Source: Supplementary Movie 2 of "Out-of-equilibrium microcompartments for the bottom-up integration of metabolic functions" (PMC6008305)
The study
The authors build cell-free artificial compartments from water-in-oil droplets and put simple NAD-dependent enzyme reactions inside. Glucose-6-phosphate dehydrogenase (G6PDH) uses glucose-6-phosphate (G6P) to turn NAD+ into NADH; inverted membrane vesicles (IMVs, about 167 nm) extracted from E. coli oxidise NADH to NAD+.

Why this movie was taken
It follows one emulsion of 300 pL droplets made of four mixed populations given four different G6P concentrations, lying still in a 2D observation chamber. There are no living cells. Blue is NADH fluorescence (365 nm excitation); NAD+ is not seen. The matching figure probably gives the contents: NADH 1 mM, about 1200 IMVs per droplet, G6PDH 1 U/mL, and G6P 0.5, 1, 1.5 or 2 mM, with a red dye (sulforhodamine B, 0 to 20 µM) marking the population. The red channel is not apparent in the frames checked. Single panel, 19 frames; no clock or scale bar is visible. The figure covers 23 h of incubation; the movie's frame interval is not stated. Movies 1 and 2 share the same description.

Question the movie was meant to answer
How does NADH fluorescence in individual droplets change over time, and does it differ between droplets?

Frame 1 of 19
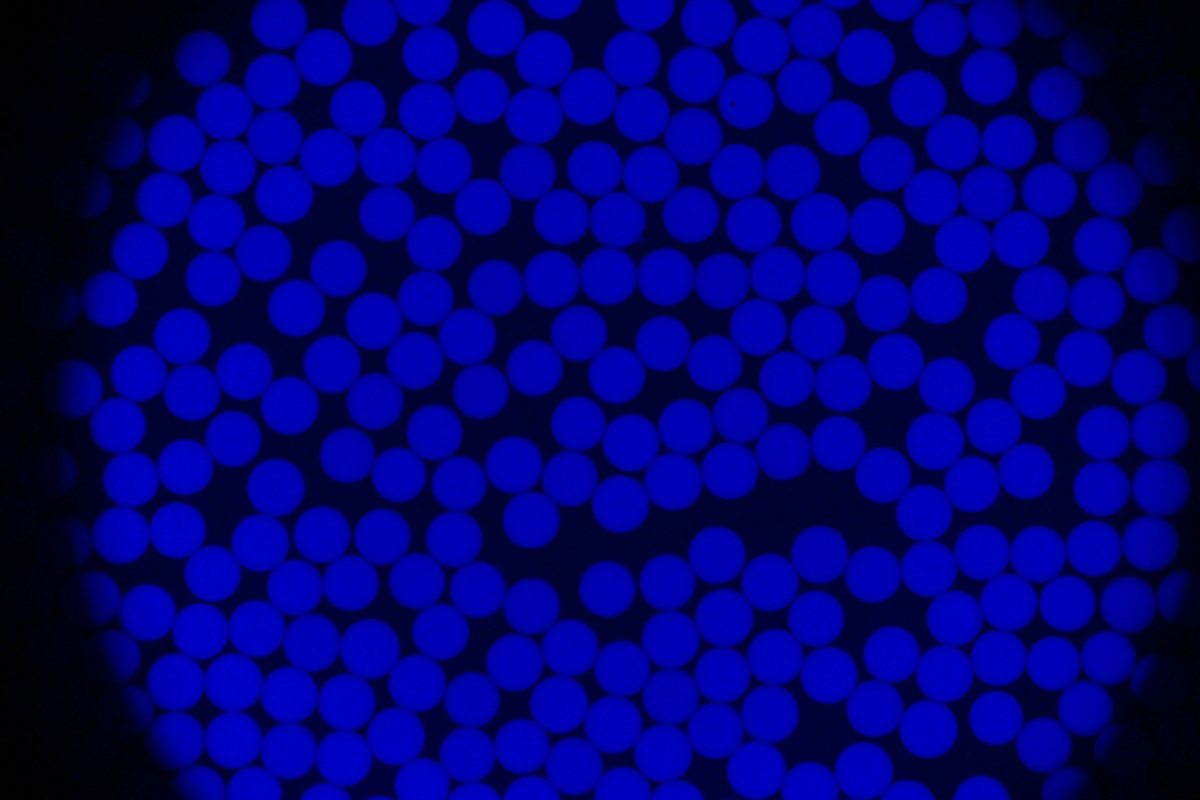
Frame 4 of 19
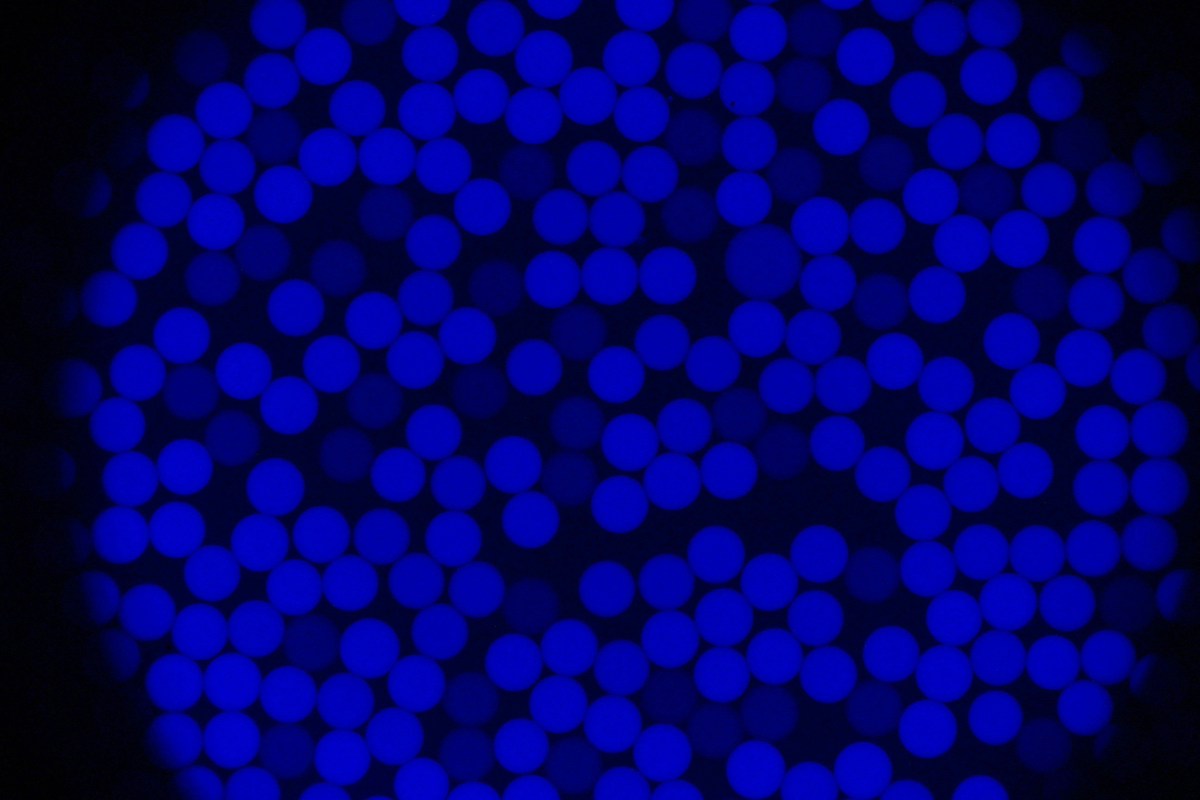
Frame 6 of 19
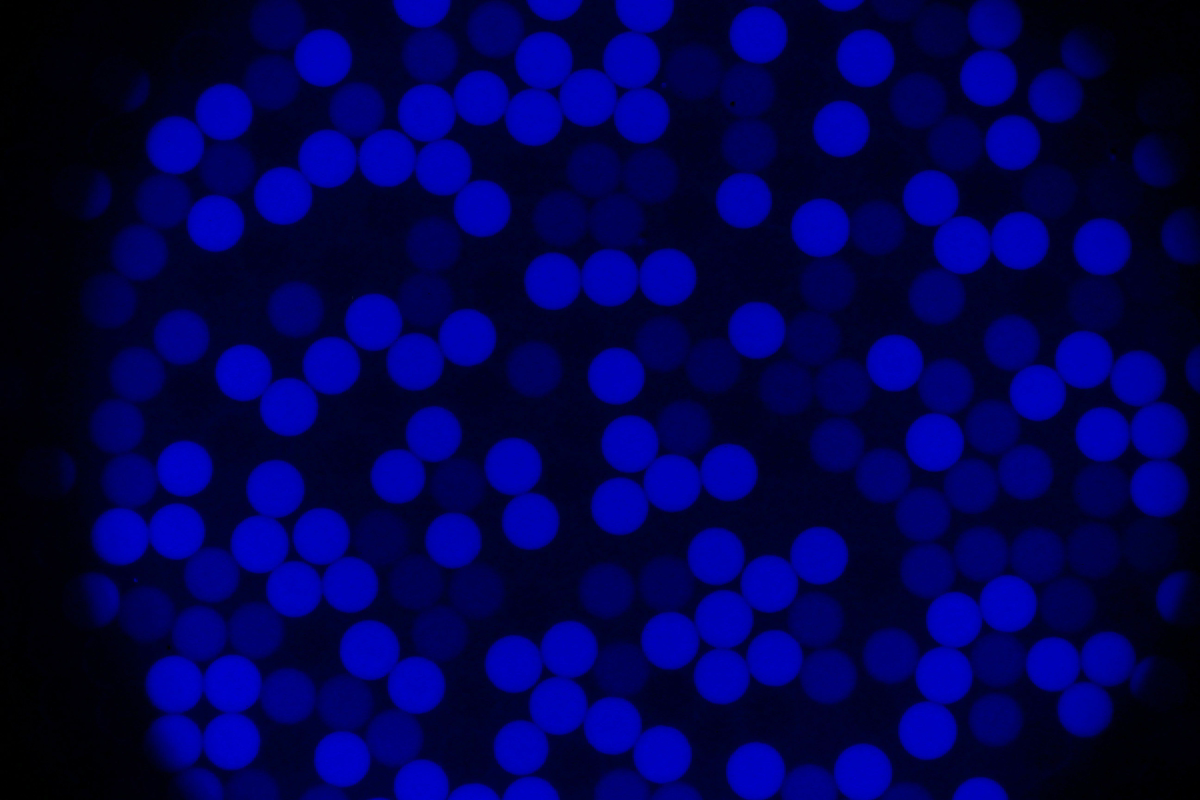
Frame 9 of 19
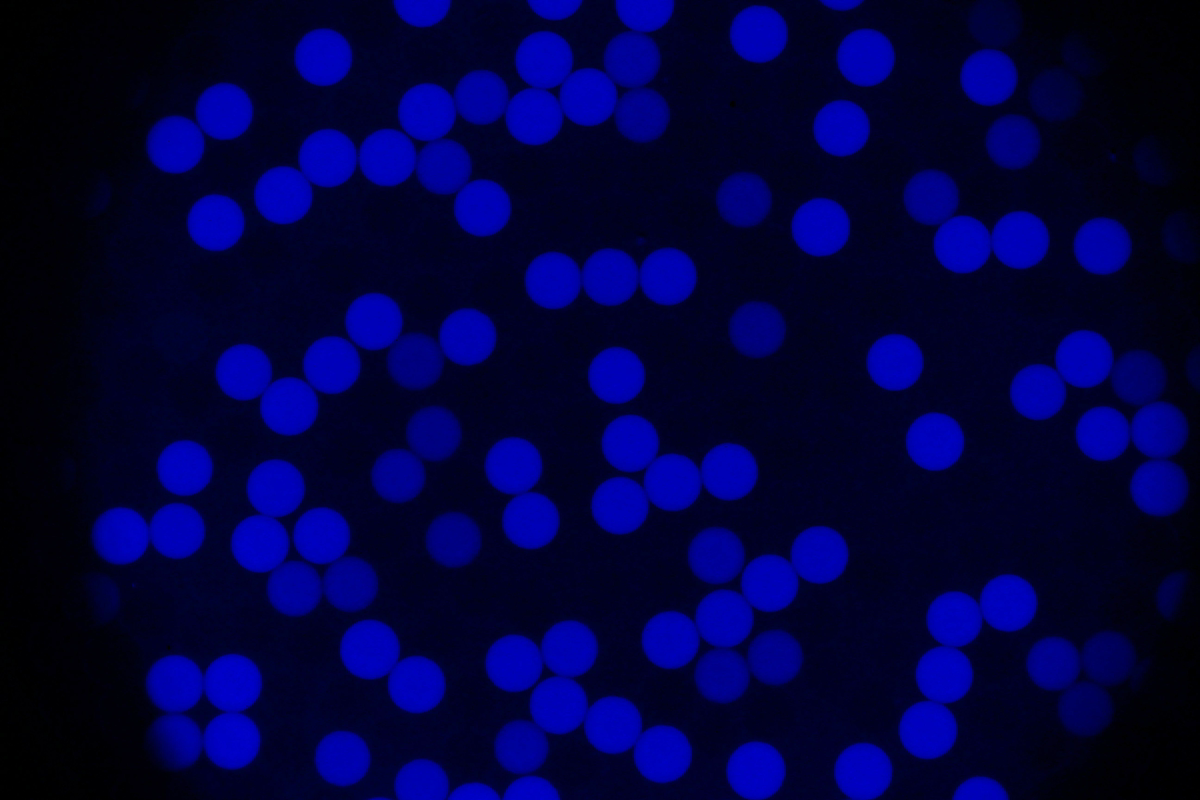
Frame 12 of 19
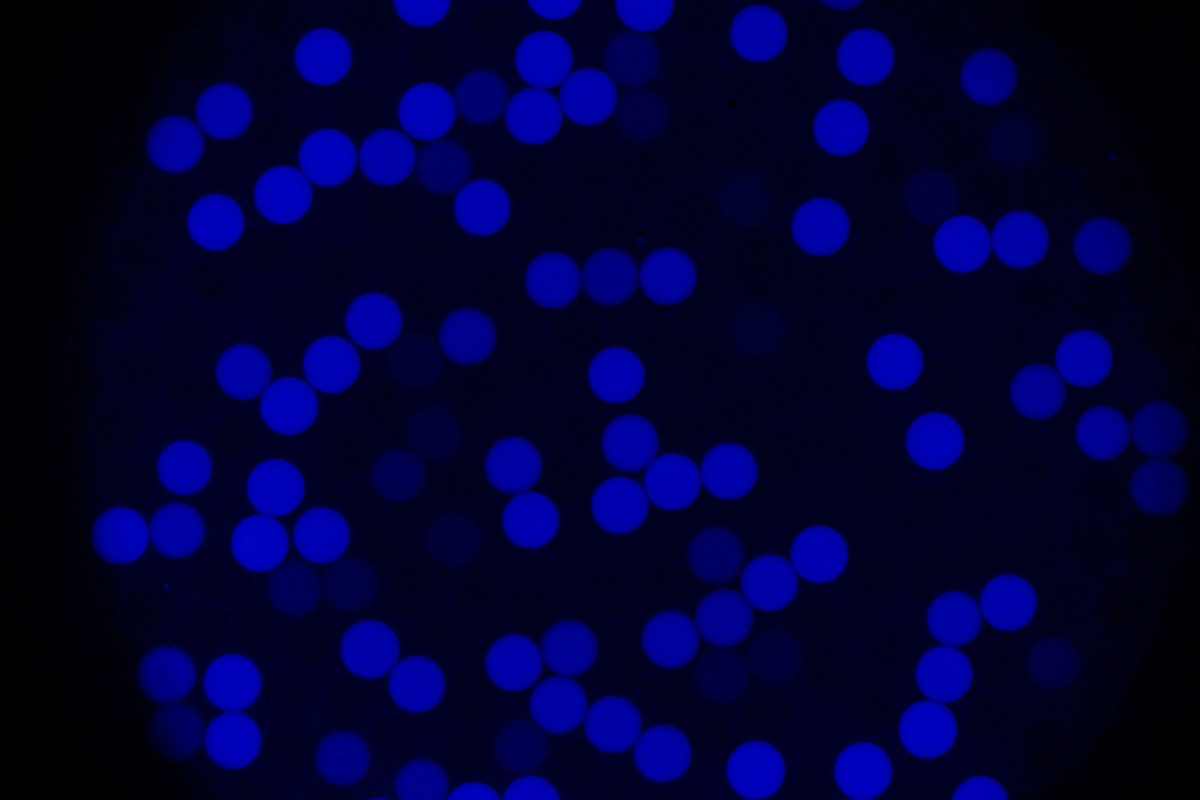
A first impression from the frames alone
The waves overlap as stoichiometry would predict, giving a test that needs no clock. Seen: wave 1 is slightly under half signal at frame 4, about when wave 2 is leaving plateau (about 80% at frame 5). Wave 2 is at about 40% at frame 6, around when the first wave 3 droplets begin to slip. Wave 3 is at about half at frame 10, shortly before more droplets start to decline. Established: one G6P restores one NADH, and G6PDH at a nominal 1 U/mL (about 1 mM per min when saturated) should far outpace a drain lasting many hours. Inference: if all populations share one IMV rate, that rate stays nearly independent of NADH level, and the listed doses apply, 0.5 mM extra G6P should delay a droplet by the time needed to drain half of a 1 mM NADH pool. Each wave should then leave plateau when the previous one is near 50%. The early overlap roughly fits, which would mean little fuel is wasted and the NADH pool itself acts as a clock. The notes did not test this.

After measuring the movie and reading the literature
Fuel clock in droplets fits only partly
In one recording of artificial droplets given rising amounts of sugar fuel, each group was expected to start fading when the group before it was about half faded; this is roughly so for the first two groups, fails for at least 22 of 24 droplets in the third, and cannot be settled for the fourth.

First, what could not be tested: the movie has one dose spacing, no dye signal, no NADH calibration and no replicate. Movie 1 is the same field recoloured. The first reader's strongest check, changing the dose step, therefore stays undone.

Each droplet holds a 1 mM NADH pool, vesicles that drain it, and G6P that refills it. If all droplets drain at one rate, half a millimolar more fuel postpones fading by the time needed to drain half the pool. Slowing shared by all droplets cancels, so uneven frame times do not matter.

The reported overlap is there: wave 1 at 0.53 and wave 2 at 0.94 in frame 4, wave 2 at 0.46 in frame 6, wave 3 at 0.54 in frame 10. Supplementary Fig. 21 numbers the droplets of this field, which separates waves 3 and 4; populations 2 and 4 were partly assigned by behaviour.

By the paper's constants the earlier wave should stand at 0.46-0.47 when the next falls to 0.95. Step 1 to 2 roughly fits: 0.49 after gamma correction, 0.57 raw, with 41 of 59 or 9 of 59 droplets in the expected band. It does not fit throughout, since at the 0.80 level it gives 0.21-0.22 against 0.32. Step 2 to 3 fails: 0.25 or 0.35, with 0 to 2 of 24 droplets in band, and neither gamma from 1 to 3 nor neighbour matching rescues it. Step 3 to 4 has a median near the prediction, but only 10-11 of 48 droplets fall in band, so it counts neither way.

The overlap is thus seen and the shared-rate rule partly supported. The cause of the miss is untested. Population 3 carried more fuel than labelled, or burned it more slowly; a preparation difference is the plainest account. Local differences in vesicle ageing, oxygen or light remain possible, but the position data conflict: later fading goes with brighter illumination in populations 1, 2 and 4, while the slowest population-3 droplets lie mostly at the dimmer left. Late drains look several-fold slower, using stamps matched by eye. Whether that slowing is common to all droplets rests on 4-9 population-3 droplets per interval and is only suggested.

The paper already holds the main idea: lifetime proportional to G6P, limited by vesicle turnover, with collapsing decays. By eye, Supp. Fig. 20c agrees with one NADH per G6P and Supp. Fig. 16 is nearly twofold off. Fuel setting lifetime is known elsewhere too. What remains is one misfitting step in one recording, to be settled by dye-swapped repeats with other dose steps.

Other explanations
(a) Population 3 prepared with a different dose or IMV content: about 45% as cause of the 2-to-3 miss. For: populations differ by preparation and one step stands out. Against: never measured; step 3 to 4 is not correspondingly shortened.
(b) Droplets or regions losing IMV activity at different rates (ageing, local oxygen, 365 nm light): about 30%. For: five slow population-3 droplets, four at the left; half-time rises with illumination in populations 1 (rho 0.42, p 0.013), 2 (0.49, p 0.0001) and 4 (0.36, p 0.0075). Against: population 3 itself 0.32, p 0.13; in the bright centre only population 2 stays significant (0.59, p 0.035, n 13), population 1 is 0.02 (n 8); four of the slow droplets sit in dimmer left-hand places, opposite to that trend; illumination is confounded with position; neighbour matching keeps the miss. The paper argues oxygen is not limiting, from solubility and a model.
(c) Display gamma or tone curve: about 5% for the 2-to-3 miss, which survives gamma 1-3. It does decide how well step 1 to 2 fits.
(d) Labels misread or wrong: about 10%. Two left-edge droplets are labelled differently in two panels of Supp. Fig. 21; removing the slow population-3 droplets does not rescue 2 to 3.
(e) A second NADH per G6P from contaminating 6-phosphogluconate dehydrogenase: about 5%. It should lengthen step 1 to 2 as well, which is near one NADH per G6P.
(f) G6PDH too slow: unlikely; modelled plateaus stay above 0.97.

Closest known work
PMC6008305 (source, opened) is the nearest: same system, lifetime linear in G6P and decays that collapse, which already contains the stoichiometric clock. Left as new: only the frame-by-frame comparison of populations in this chamber and the single step that misses.
PMC5520059 (opened, passages): carbodiimide-fuelled assemblies with lifetime rising linearly with fuel; different chemistry, no wave-overlap test.
PMC6641946 (not opened, search abstract only): ATP-fuelled DNA system with programmable steady states; general kin.
PMC10127272 (opened by keyword, no match for Beneyton or IMV): review of reducing power in synthetic cells; content not read.

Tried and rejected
Red channel for dye coding: empty. Movie 1 as a replicate: same recording. Unequal frame intervals: the test needs no clock. Gamma 1-3, neighbour matching, and removing slow population-3 droplets: none rescues step 2 to 3. Interpolation between frames: raw population 2 is already 0.22 at frame 7 with population 3 still at 0.92, so it is not the cause. Bleaching: plateaus stay near 1.0 for many frames. Frame 19 has no visible droplets and was used only as a background and illumination reference, which is itself an assumption. A claim that populations 3 and 4 slow together was weakened because few population-3 droplets remain.

